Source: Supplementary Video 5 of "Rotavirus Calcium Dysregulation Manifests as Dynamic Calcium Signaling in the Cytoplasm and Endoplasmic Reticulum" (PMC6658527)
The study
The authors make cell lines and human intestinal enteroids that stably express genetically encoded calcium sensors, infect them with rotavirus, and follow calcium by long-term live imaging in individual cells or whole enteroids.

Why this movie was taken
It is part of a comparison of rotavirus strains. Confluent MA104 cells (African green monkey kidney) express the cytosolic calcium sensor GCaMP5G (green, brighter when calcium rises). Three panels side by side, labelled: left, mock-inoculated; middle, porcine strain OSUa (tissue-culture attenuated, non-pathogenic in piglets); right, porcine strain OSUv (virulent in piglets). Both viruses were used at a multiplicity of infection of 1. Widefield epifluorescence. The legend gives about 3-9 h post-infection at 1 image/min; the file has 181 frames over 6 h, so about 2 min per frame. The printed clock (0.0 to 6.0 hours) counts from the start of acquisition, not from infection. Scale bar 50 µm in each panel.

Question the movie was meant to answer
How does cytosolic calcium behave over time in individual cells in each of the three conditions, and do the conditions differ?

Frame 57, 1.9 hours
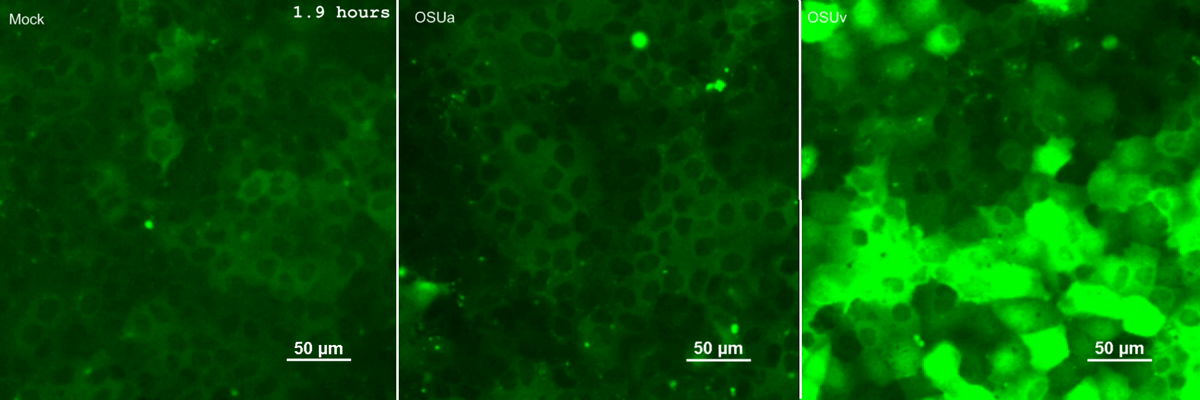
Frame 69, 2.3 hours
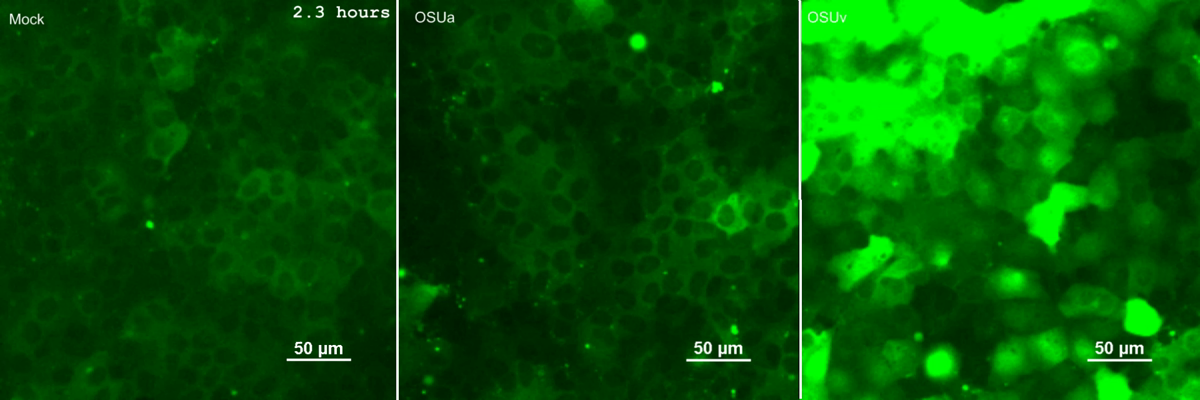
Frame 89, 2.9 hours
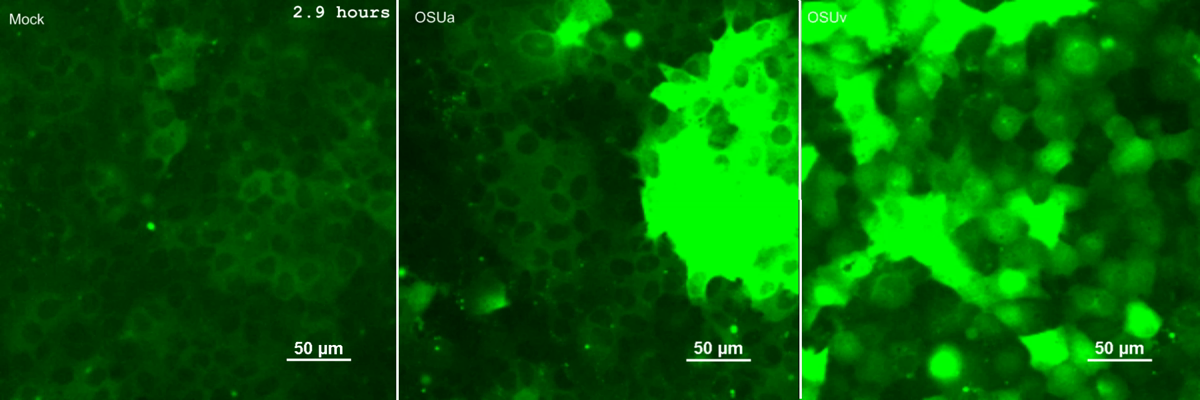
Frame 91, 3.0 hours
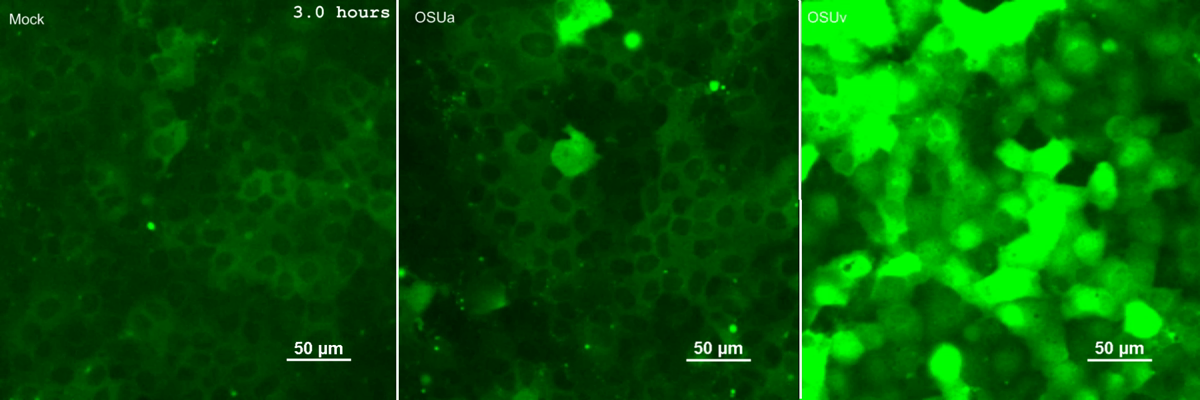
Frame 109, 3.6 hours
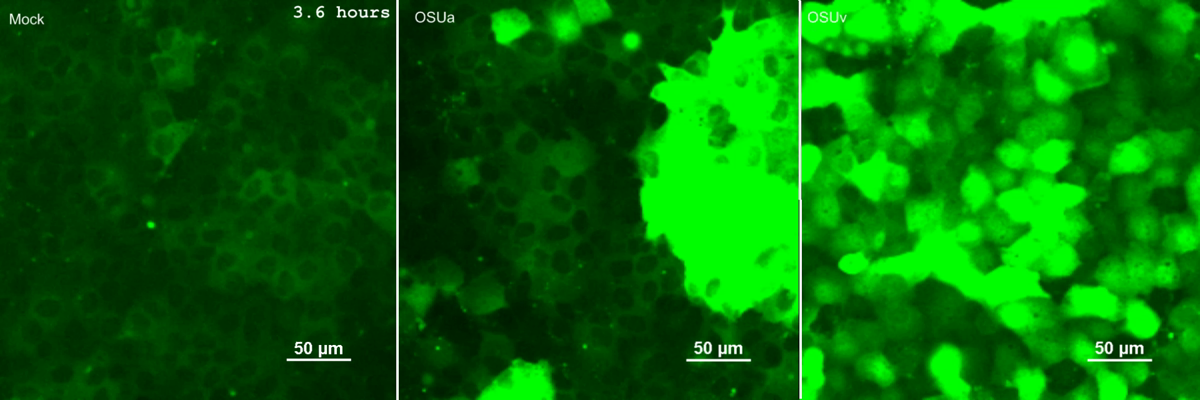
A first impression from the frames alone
A candidate trigger cell: weak and strong events in one territory repeatedly peak at the same edge cells. The notes inferred a trigger from the repeating footprint. The partial events point to one more directly. At 1.7, 2.4, 3.1, 4.1 and 4.8 h the brightest cells lie at nearly the same spot on the right edge, and GCaMP5G falls off away from it. At 3.2 h a cell or two there flare with almost no neighbours recruited, and at 5.5 h again with only one or two. The same source would then give private flares, graded local responses and saturating surges over about 250 µm. That suggests variable messenger release, or a release threshold separate from the trigger's own calcium rise. Inference: the true source may lie just outside the field, and 2-min sampling may catch some surges while starting or ending.

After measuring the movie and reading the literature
One hot spot repeatedly sends calcium bursts
In a rotavirus-infected cell sheet, a small spot of one to a few cells at the edge of the view lights up again and again, sometimes nearly alone and sometimes with a large patch of neighbours, but the snapshots are too slow and too overexposed to show that this spot controls how far each burst spreads.

What this movie cannot test comes first: whether the spot's calcium peak sets how far a wave travels, whether the spot is infected, which messenger is used, and what lies beyond the field edge. The spot is clipped in most larger events, frames are 2 min apart, and there is no infection marker.

Rotavirus-infected cells flicker with calcium and, as later papers show, also send calcium waves into uninfected neighbours. A repeating spot is real in this one OSUa territory. Cells at mid-height on the right edge brighten in about 30 episodes, and the active area ranges from 488 to 28,228 um2. The signal is highest at the spot in 22 of 38 event frames, including 6 of 6 narrow flares. The panel does not drift and mock cells are quiet.

Several measurements limit the claim. Small flares peak at two positions 15-20 um apart, so one cell is not shown. Large surges centre at or beyond the field edge and about 30 um above the spot. Two event frames are rings, dim at the edge and brighter inside; 14 are too saturated to place a peak; three more show activity with the spot quiet. The 5.5 h flare recruits a chain of cells and follows a large surge.

Timing explains part of the variety. In the fast movie, spikes have a median half-width of 10.8 s and neighbours peak seconds apart, so a nearly private flare may be a young wave. Identical waves in a simple simulation gave 46-82% near-full snapshots against 4 of 38 observed, which favours some real variation in reach, but the model also predicts far more rings than I saw.

The pattern repeats in two of four other movies, with other strains. In Video 2, two of four selected antigen-positive cells show both weak and wide recruitment; cell A recruited 18,461 px and 3,764 px at nearly equal brightness. In Video 4 one focus gives patches from 137 to 10,049 px. Sampling at 1-2 min leaves the same ambiguity there.

The source paper treats this movie as spikes per cell; the passages read, Figs 3 and 4 and the supplement's legends do not describe waves or sources. The nearest paper opened already reports private signals and waves from the same infected cell (PMC10790754), and OSUa/OSUv waves have been counted (PMC11740935). Only a graded reach from one source would be new, and that is untested. Fast, unsaturated imaging with an infection marker and the whole territory in view would decide it.

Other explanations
1. Phase sampling of stereotyped waves alone: about 20%. For: short spikes in Video 3, 17 of 30 episodes in one frame, 2 ring frames. Against: size distribution (crude model), and cell A in Video 2 with near-equal brightness but 18,461 and 3,764 px recruited (phase also uncontrolled, clipping unchecked). 
2. Graded messenger release, or a release threshold separate from the trigger's calcium rise (first reader's mechanism): about 15%, untested. For: bright spot with few recruits (frames 71, 98, 116). Against: these look equally like young waves; rho 0.64; clipping; no messenger sensor. 
3. Source outside the field, visible edge cells being first responders: about 40%, compatible with the best explanation. For: fitted centres at or beyond the edge, about 30 um above the spot. Against: small flares look confined to the visible spot, though the hidden side is unknown. 
4. Several infected cells taking turns (MOI 1): about 40% as a contributor. For: two peak positions 15-20 um apart, a second flickering edge band near y 135 from about frame 127, and frames 142, 174, 180 with the spot quiet. Against: 6 of 6 narrow events at the one spot. 
5. Drift, focus or display artefact creating the events: under 3%; display clipping does, however, hide amplitudes.

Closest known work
Nearest: PMC10790754 (mBio 2023; opened). MA104-GCaMP6s with SA11-mRuby: infected cells make intracellular signals that do not propagate and also intercellular waves; one filmstripped cell shows both, and private signals continue after waves begin. Same: private flares and waves from one source. Different: infection reporter, other strain; in the passages read there is no plot of trigger amplitude against recruited area and no description of graded intermediates. 
PMC11740935 (Sci Adv 2025; opened): waves around infected cells for OSUv and OSUa at low MOI, more and earlier for OSUv; across strains, spike counts track wave counts. It counts features above a size threshold, so small events are left out. 
PMC7957961 (Science 2020, ADP waves) could not be opened. PMC7891116 (commentary on it) and PMC4300085 (abortive and propagating intracellular waves, model) were seen only as search abstracts. 
Left as new: only the possible graded range of reach from one OSUa source, which this movie cannot establish.

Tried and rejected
Trigger brightness versus area (rho 0.64): clipped and phase-confounded. Recurrence map (1.0 at the spot, 0.2 at 135-150 um): circular, since episodes were chosen by that spot. Video 2 trigger-recruit correlations for cells A-D (rho 0.34, -0.31, 0.22, 0.03): inconsistent, with overlapping zones and shifting baselines; they do not support a tight link. Video 4 patch size does not follow core brightness (2,543 px at core 175, 8,893 at core 106), but at 2-min sampling this has the same phase problem. Brightest-pixel entries in a check at about (229-240,40-44) are a static bright spot and were ignored. A check failed on slicing and was redone as a check. Order of recruitment within an OSUa wave: not recoverable. Phase sampling alone: disfavoured, not excluded.

